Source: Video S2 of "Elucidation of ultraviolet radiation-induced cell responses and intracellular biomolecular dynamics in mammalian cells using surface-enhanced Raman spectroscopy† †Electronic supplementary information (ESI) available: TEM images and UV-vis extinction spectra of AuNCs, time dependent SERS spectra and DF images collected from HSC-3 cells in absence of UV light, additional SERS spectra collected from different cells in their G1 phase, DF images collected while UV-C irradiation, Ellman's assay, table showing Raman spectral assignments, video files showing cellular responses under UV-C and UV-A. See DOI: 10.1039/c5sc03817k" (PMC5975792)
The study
The authors load cultured cancerous (HSC-3) and non-cancerous (HaCaT) human cells with gold nanocubes and use Raman spectroscopy and dark-field microscopy to follow how living cells respond to UV-C (254 nm) or UV-A (365 nm) light.

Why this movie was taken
It is most likely the control without UV light, for comparison with movies of irradiated cells; the file itself does not state the treatment, and the UV-A movie is the main alternative. The cells are HSC-3, a human oral squamous carcinoma line, given 37 nm gold nanocubes carrying PEG, a cell-penetrating RGD peptide and a nuclear localization peptide meant to bring them near the nucleus. There is no fluorescent label: the bright red-orange signal is light scattered by the nanocubes. Single dark-field panel; axis numbers are probably stage coordinates in µm. Scale bar 20 µm. The last frame is marked 280 min; the frame interval is not stated.

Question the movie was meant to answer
How do the cells and the nanocubes inside them behave over time when no UV light is applied?

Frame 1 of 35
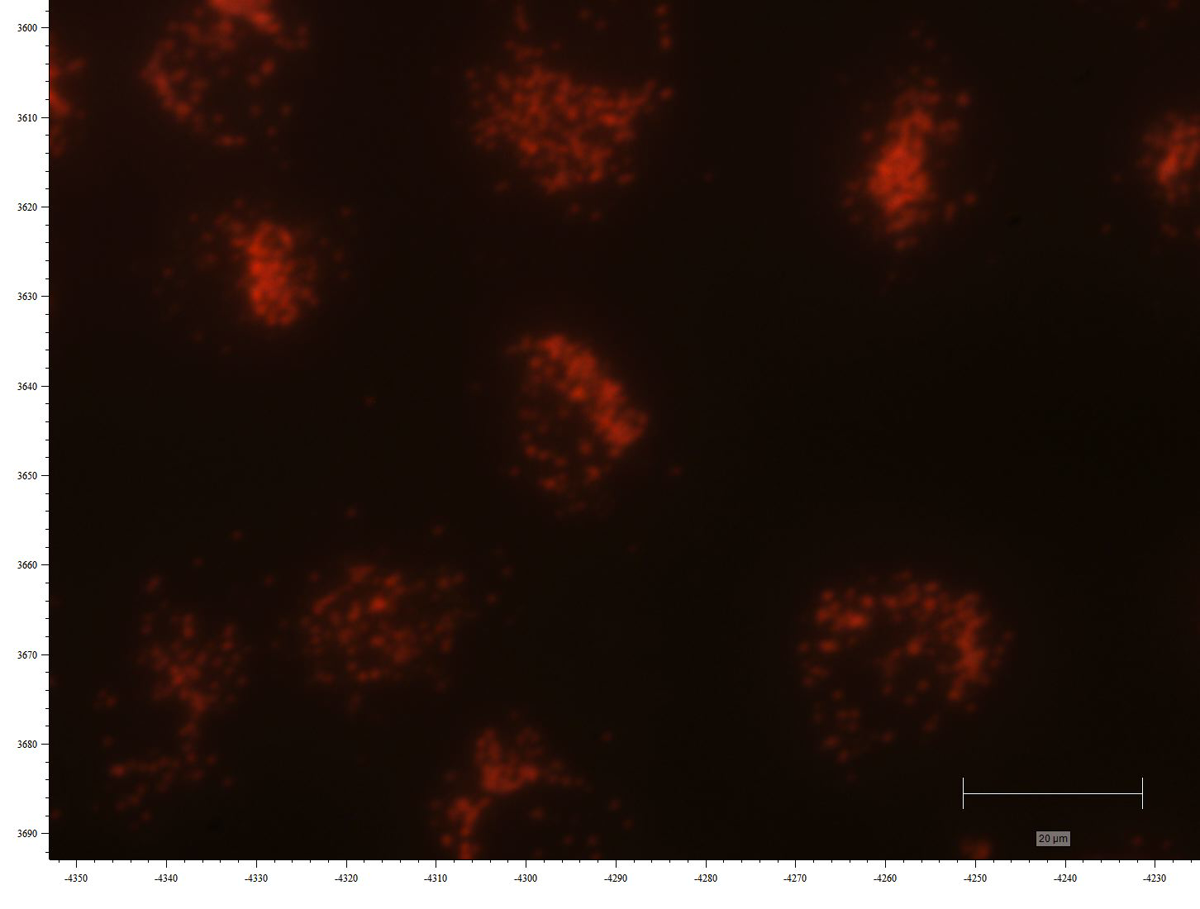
These HSC-3 carcinoma cells have already taken up their gold nanocubes and hold them in clusters deep in the cytoplasm, so the particles report where the cells keep internalised cargo. In other cells, RGD peptides bind integrins at the surface and trigger endocytosis; dynein then carries late endosomes and lysosomes along microtubules toward the centrosome, while kinesins carry them outward [PMC9452499]. The nuclear localization peptide could recruit importins only on cubes that reach the cytosol, and carrier-assisted import is reported only up to about 39 nm [PMC3814595]. If 37 nm is the edge length, a cube spans about 52 nm across a face diagonal even before its coating, so most should be too large to enter.

Here the scattering comes from many separate puncta, each probably a vesicle holding several cubes, with very few between cells. Several cells carry them as a crescent or incomplete ring around a darker zone, probably the nucleus, with one side more crowded. Others hold a compact clump, which fits a juxtanuclear vesicle pool, though a rounder cell or a different focal depth could look similar. The cell edges themselves are barely visible.

The cells are well separated, and nothing shows obvious blebbing or fragmentation. The movie, probably the unirradiated control, will test whether cells keep moving, dividing and redistributing this cargo over hours, or whether loading alone harms them. A single frame cannot yet show viability.

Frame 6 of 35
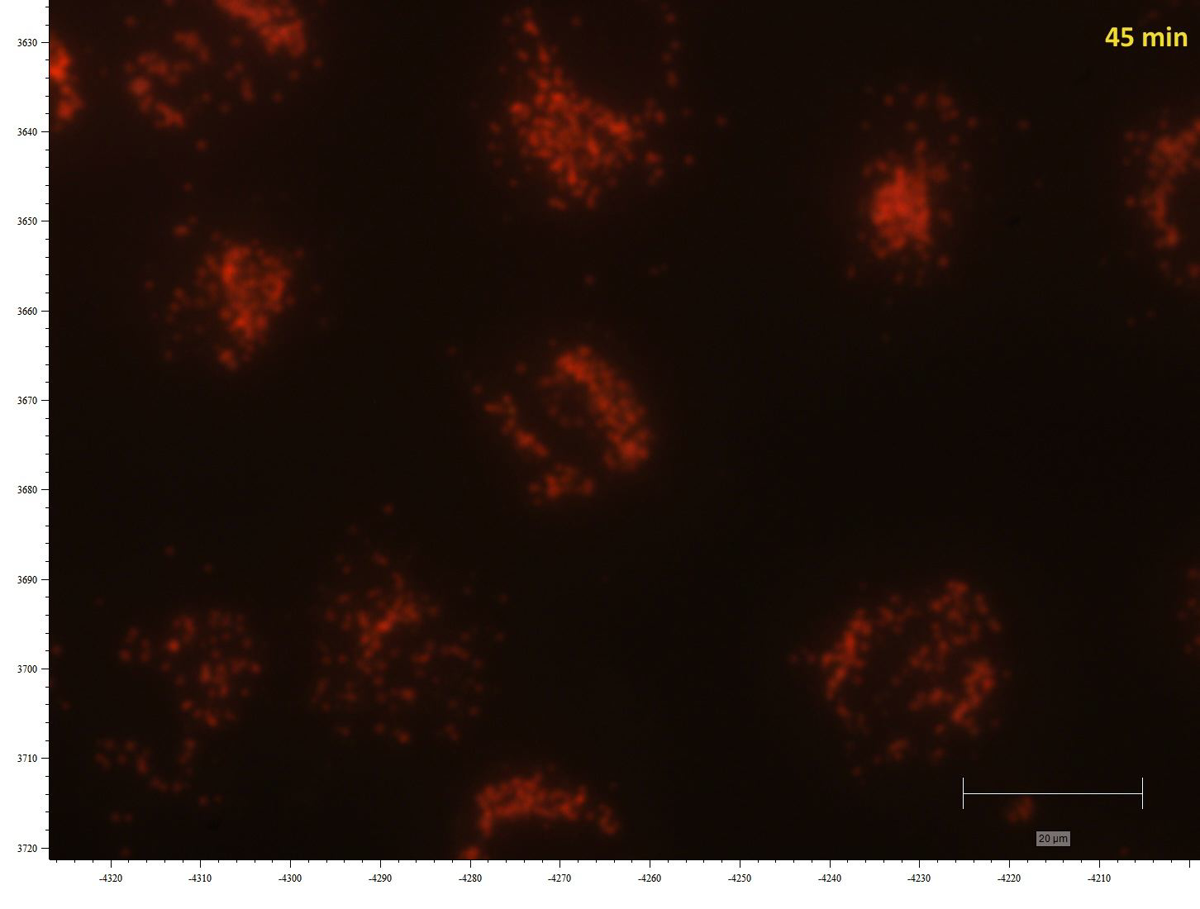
The cells keep their cargo in motion but still confined to the perinuclear cytoplasm, rearranging it over 45 minutes without losing or obviously dispersing it. The central cell shows this best: its crescent opens early into an arc around a dark oval, then a second band lines the opposite side, while the original band stays the densest. This supports the reading of the dark zone as a nucleus that excludes most vesicles, with no sign of bulk nuclear entry. Dynein and kinesin probably shuttle the vesicles along microtubules, although nuclear rotation, cell reshaping or a focus change could also redraw the ring.

The large cell's ring becomes patchier, while the clumped cells loosen and tighten between frames, so their compactness shows no steady trend.

The cells shift only a few micrometres relative to one another; the larger coordinate change is shared and reflects stage movement. None divides or visibly fragments, so loading has caused no overt collapse so far.

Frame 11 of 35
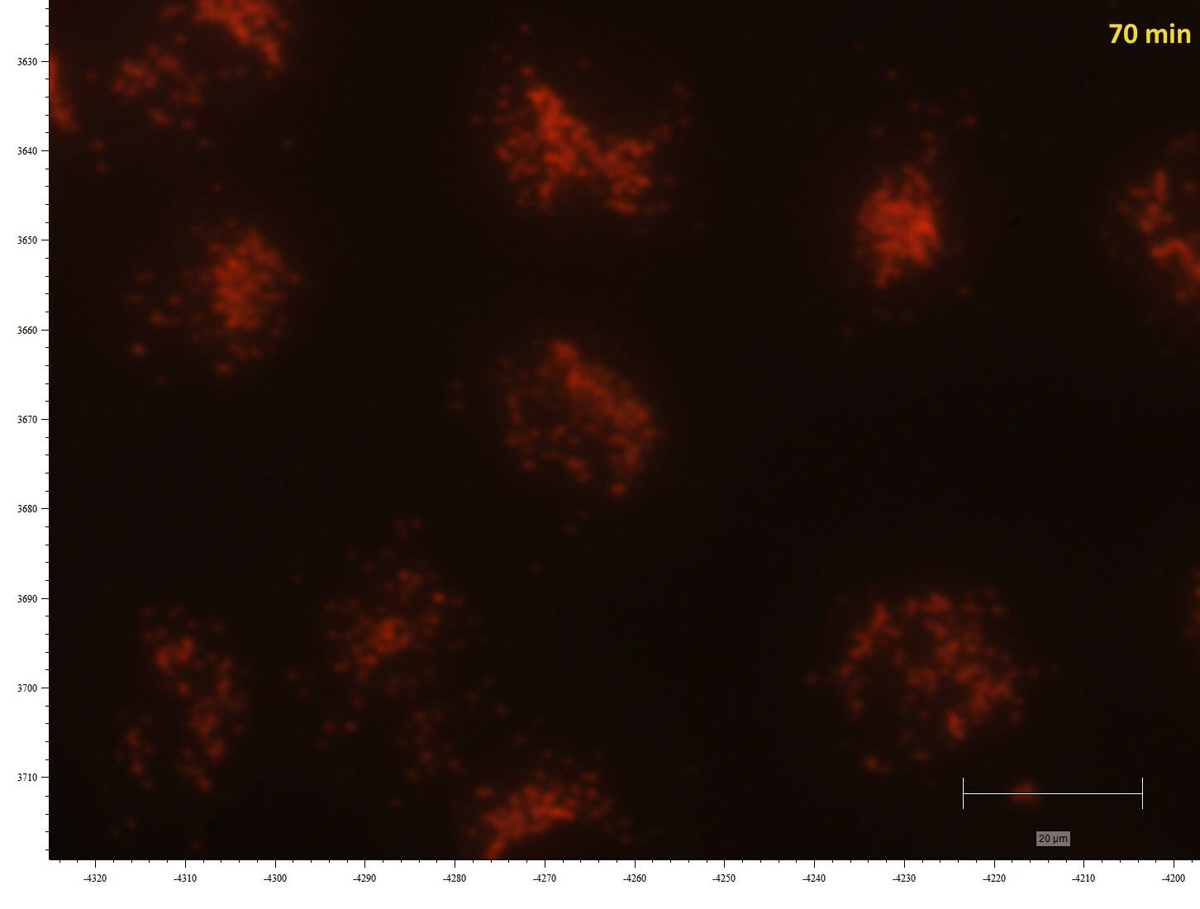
The cells keep sorting their cargo around the nucleus, and individual cells now do this differently. In the central cell, the band opposite the dense arc breaks up within the first few frames, and separate puncta spread across the formerly dark oval until it is nearly filled at 70 min. The puncta stay discrete, so vesicles probably lie above or below the nucleus, or the nucleus has turned or shifted in depth. Nuclear entry cannot be excluded, but nothing here requires it.

The neighbour above draws its cargo into two lobes around a notch, perhaps an indented nucleus. Below and to the left of the central cell, a loose ring becomes a one-sided cluster with a trail of puncta late in the interval, as expected if the cell is elongating or its vesicles are being pulled along microtubules toward the centrosome.

The compact clump persists, which favours a stable juxtanuclear pool. No cell divides or fragments, so active rearrangement continues without overt damage.

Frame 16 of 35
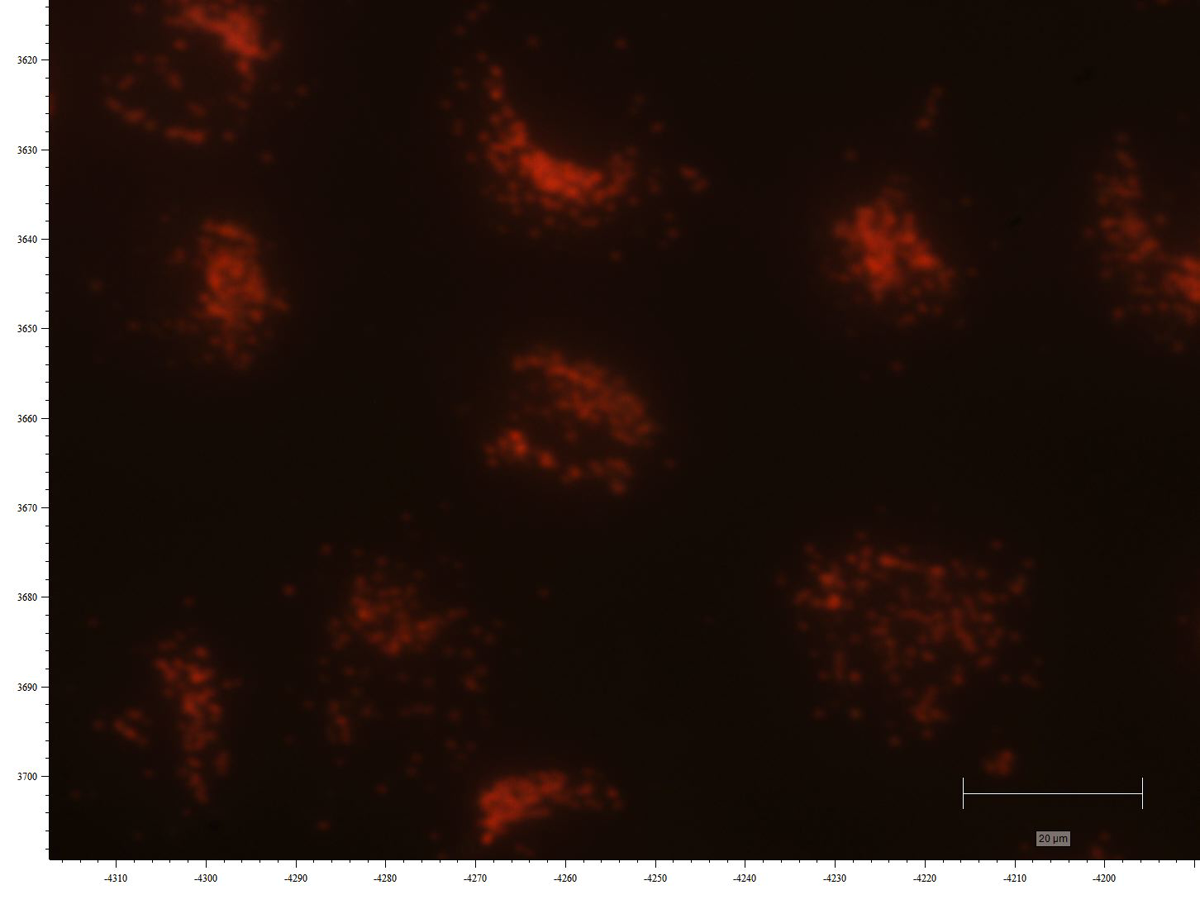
The cells return much of their cargo to the nuclear margin, which weakens the case for particles having entered the nucleus. In the central cell, puncta filling the oval part over several frames, and by 92 min two bands again flank a dark gap. Such reversal fits vesicles passing above or below the nucleus, or the nucleus turning or shifting in depth.

The neighbour above gathers its two lobes into one crescent, densest at its base, cupping a broad dark zone. That curve now looks like the edge of a whole nucleus rather than the indented one I suggested, with vesicles probably drawn toward a centrosome on that side.

The large cell does the opposite, losing its dark centre as puncta scatter over a wider area, perhaps as it flattens or its vesicles move outward. These opposite changes argue against a uniform focus shift alone. Its upper margin of puncta also advances toward the clump at right, which moves to meet it, so their cargo centres close from about 49 to 40 µm in under half an hour. At least one of these cells is probably migrating or spreading. No division or fragmentation is visible.

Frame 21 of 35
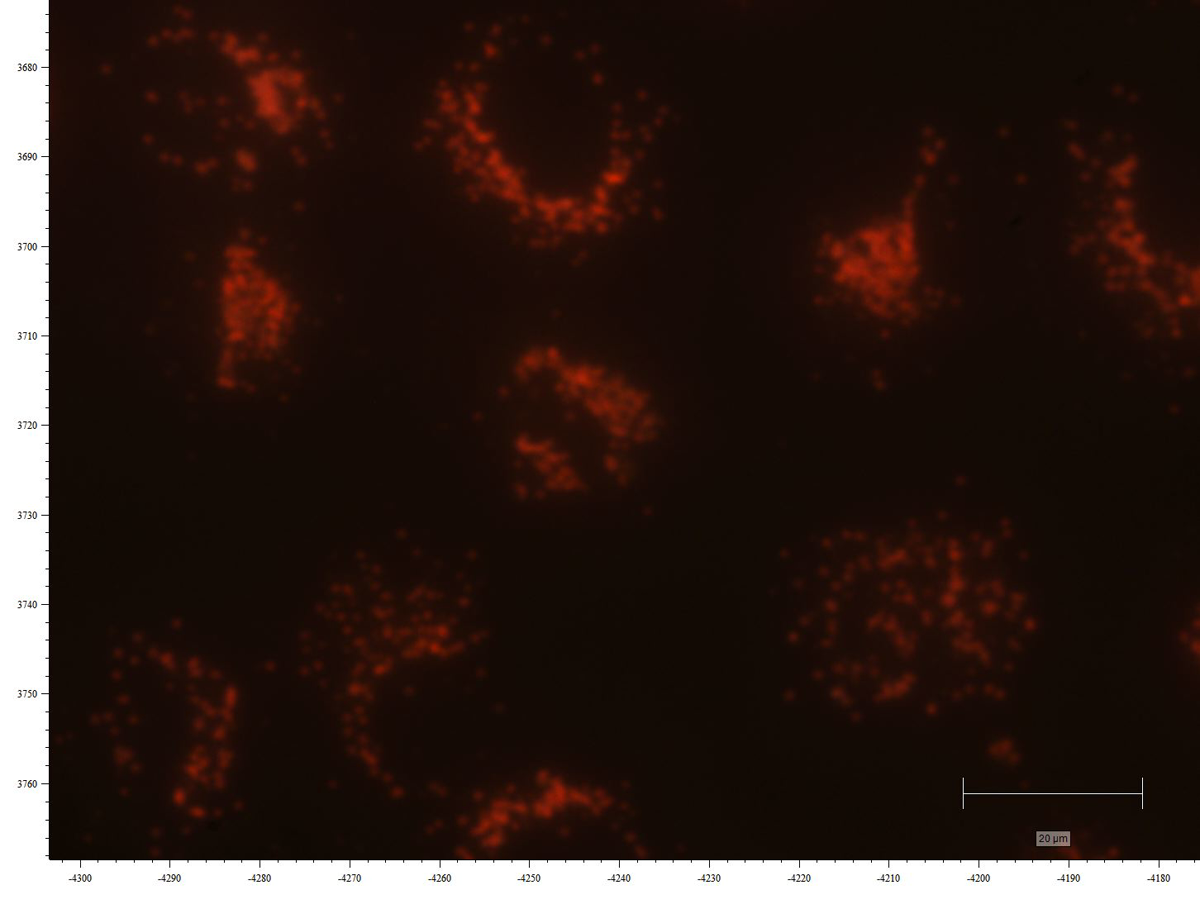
Several cells now spread their cargo along the nuclear margin instead of packing it on one side. The neighbour above the central cell shows this as a steady trend: its dense base thins while puncta extend up both flanks, turning the crescent into a deep U around a clear zone. Vesicles probably leave the centrosomal pool along microtubules, though a turning nucleus or flattening cell could also spread them. The lower-left cell gains sparse puncta opposite its band.

The cell just below and left of the central one abruptly forms a hook around a dark hollow, so the trail I linked to elongation may instead have been cargo skirting its nucleus. Refocusing after the stage move near 120 min could sharpen some rims.

The clump at right joins outlying puncta through a thin, straight file, suggesting transport along a microtubule bundle or into a protrusion. The large cell stays rounded and evenly speckled, with vesicles probably over its nucleus. The central cell's gap partly fills, then reopens. No division or fragmentation is visible.

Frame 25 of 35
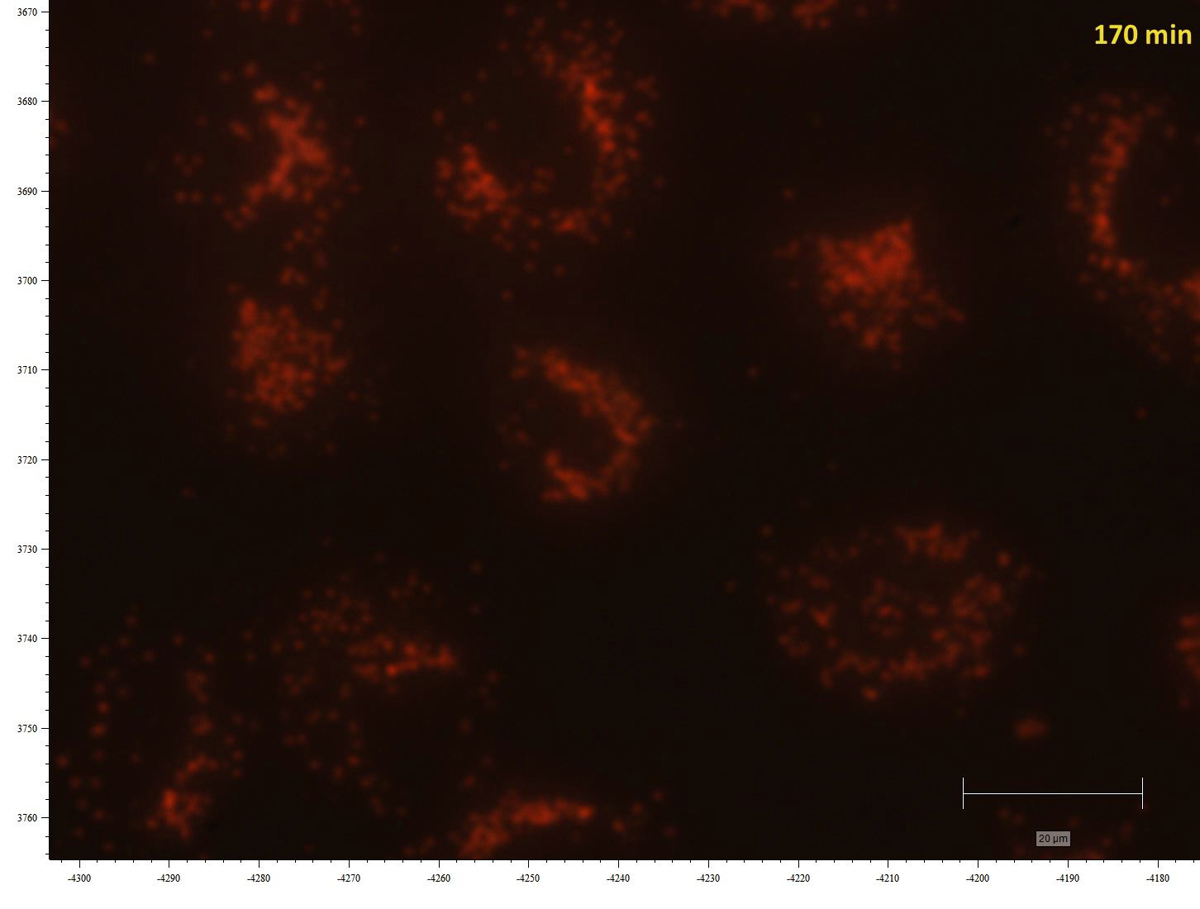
The cells keep redistributing cargo along the nuclear margin, and by 170 min several dense pools have moved or loosened. In the neighbour above the central cell, the U first nearly closes into a ring, then its base thins while cargo collects in a lower-left cluster and along the right flank. The clear zone persists throughout, so vesicles are probably travelling around a nucleus that still excludes them, although the nucleus turning could carry them too. The central cell draws its smaller band into a tight cluster, then links it to the main band through one side, making a C around the hollow.

The right-hand clump loses its straight file within two frames, so that track or protrusion was short-lived; its puncta may have rejoined the pool. The clump at left loosens, which weakens my view of such pools as stable. The hook below the central cell disperses into scattered puncta plus one short band, while the large cell gains a partial rim.

No cell divides or visibly fragments, so cargo remains mobile without overt collapse.

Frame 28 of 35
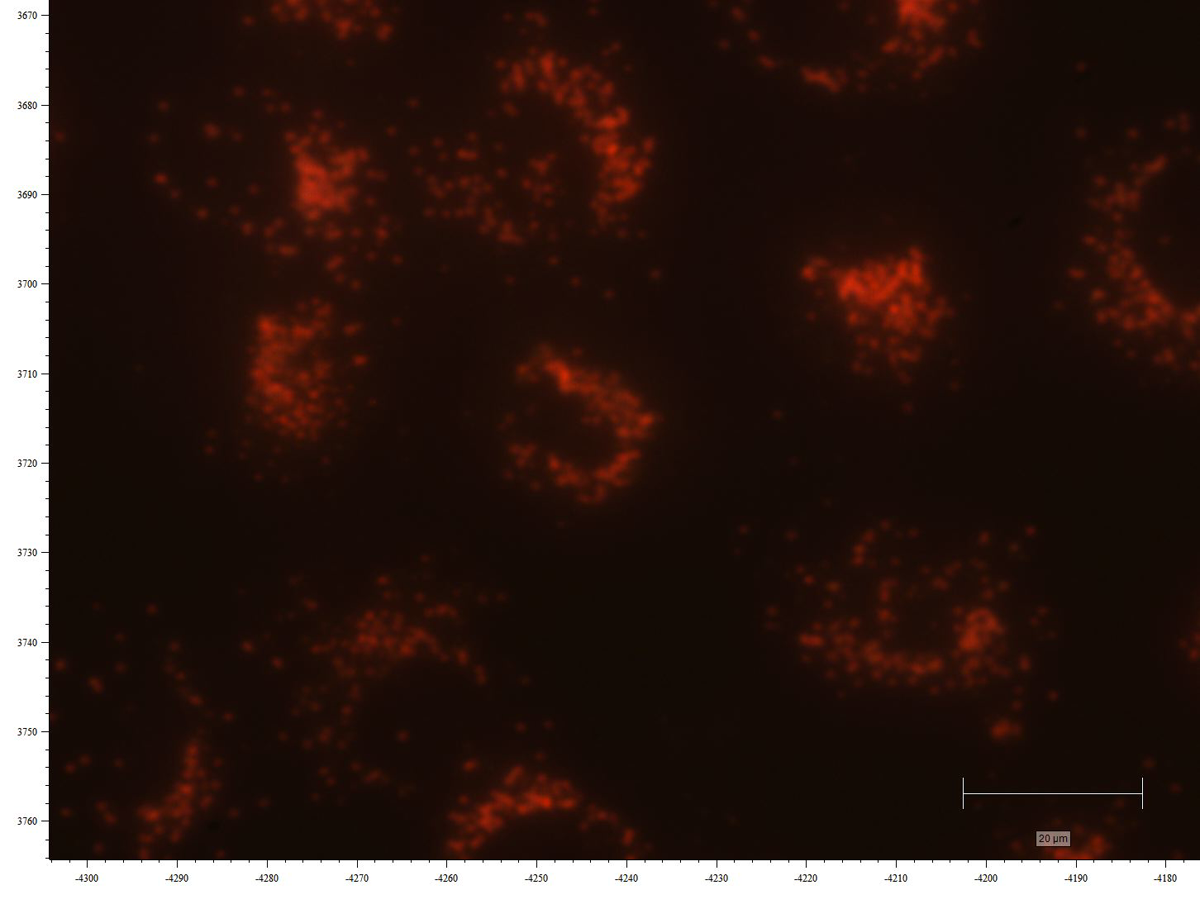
The cells continue to gather and release perinuclear cargo independently. In the upper-left cell, a branched pool narrows into a spindle, then tightens into a compact clump, while sparse puncta show again on the far side of a dark zone, probably its nucleus. Dynein could be drawing vesicles toward the centrosome there, so a loosened pool can evidently re-form.

The neighbour above the central cell does the reverse with its lower-left cluster, which thins into scattered puncta over several frames, leaving most cargo in an arc along the upper and right nuclear margin. The large cell regains a clear rim, then turns lopsided, with a band along its base and a new cluster at one end; softer focus in between partly accounts for its evenly speckled look. The central cell keeps its C throughout, so not every arrangement is short-lived.

The cells are also changing position. The upper-left cell's cargo shifts about 5 µm and the right-hand clump nearly 3 µm, both downward relative to the central cell, and the cell at the top edge slides further into view in the same direction. Several cells are probably migrating, although the central cell could instead be moving away from them. No division or fragmentation is visible.

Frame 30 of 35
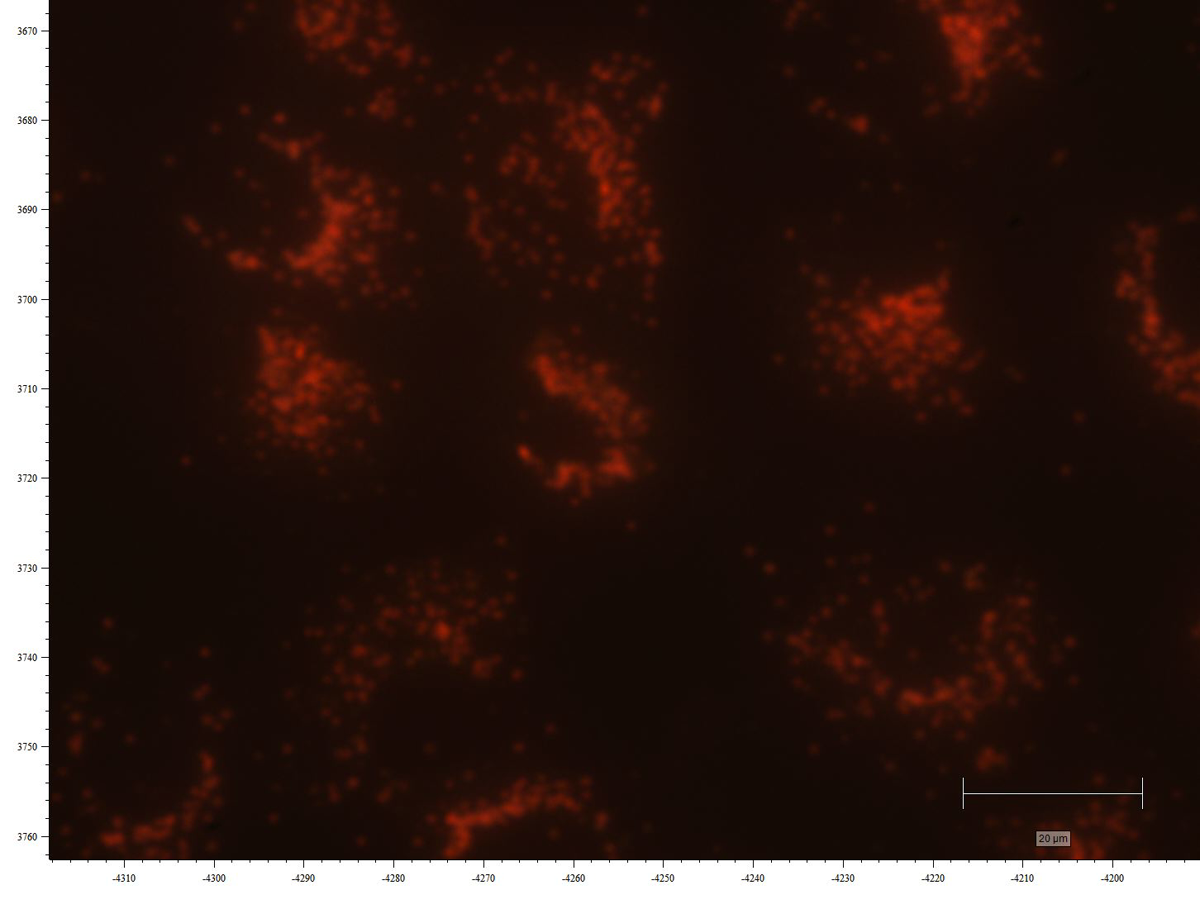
The cells open some of the cargo pools they had just gathered, so these pools look like passing states rather than endpoints. In the upper-left cell, the compact clump stretches at 210 min, then unfolds into a crescent cupping a clear zone, with short bands continuing around its margin. That supports a nucleus there and means the pool I linked to dynein was short-lived; vesicles may have spread along microtubules, or the nucleus may have pressed into or turned against the pool.

The large cell disperses its end cluster by 210 min, leaving puncta around a clear centre. The neighbour above the central cell scatters its arc over more of the clear zone and a straighter outer side, perhaps as it flattens or changes shape. The right-hand clump also loosens, whereas the top-right cell concentrates its cargo into a wedge and thins its rim. These opposite changes are hard to explain by refocusing alone.

The upper-left, right-hand and large cells all shift about 4 to 5 µm in the same direction relative to the central cell, so either they are migrating together or the central cell is leaving them. The central cell keeps its C. No division or fragmentation is visible.

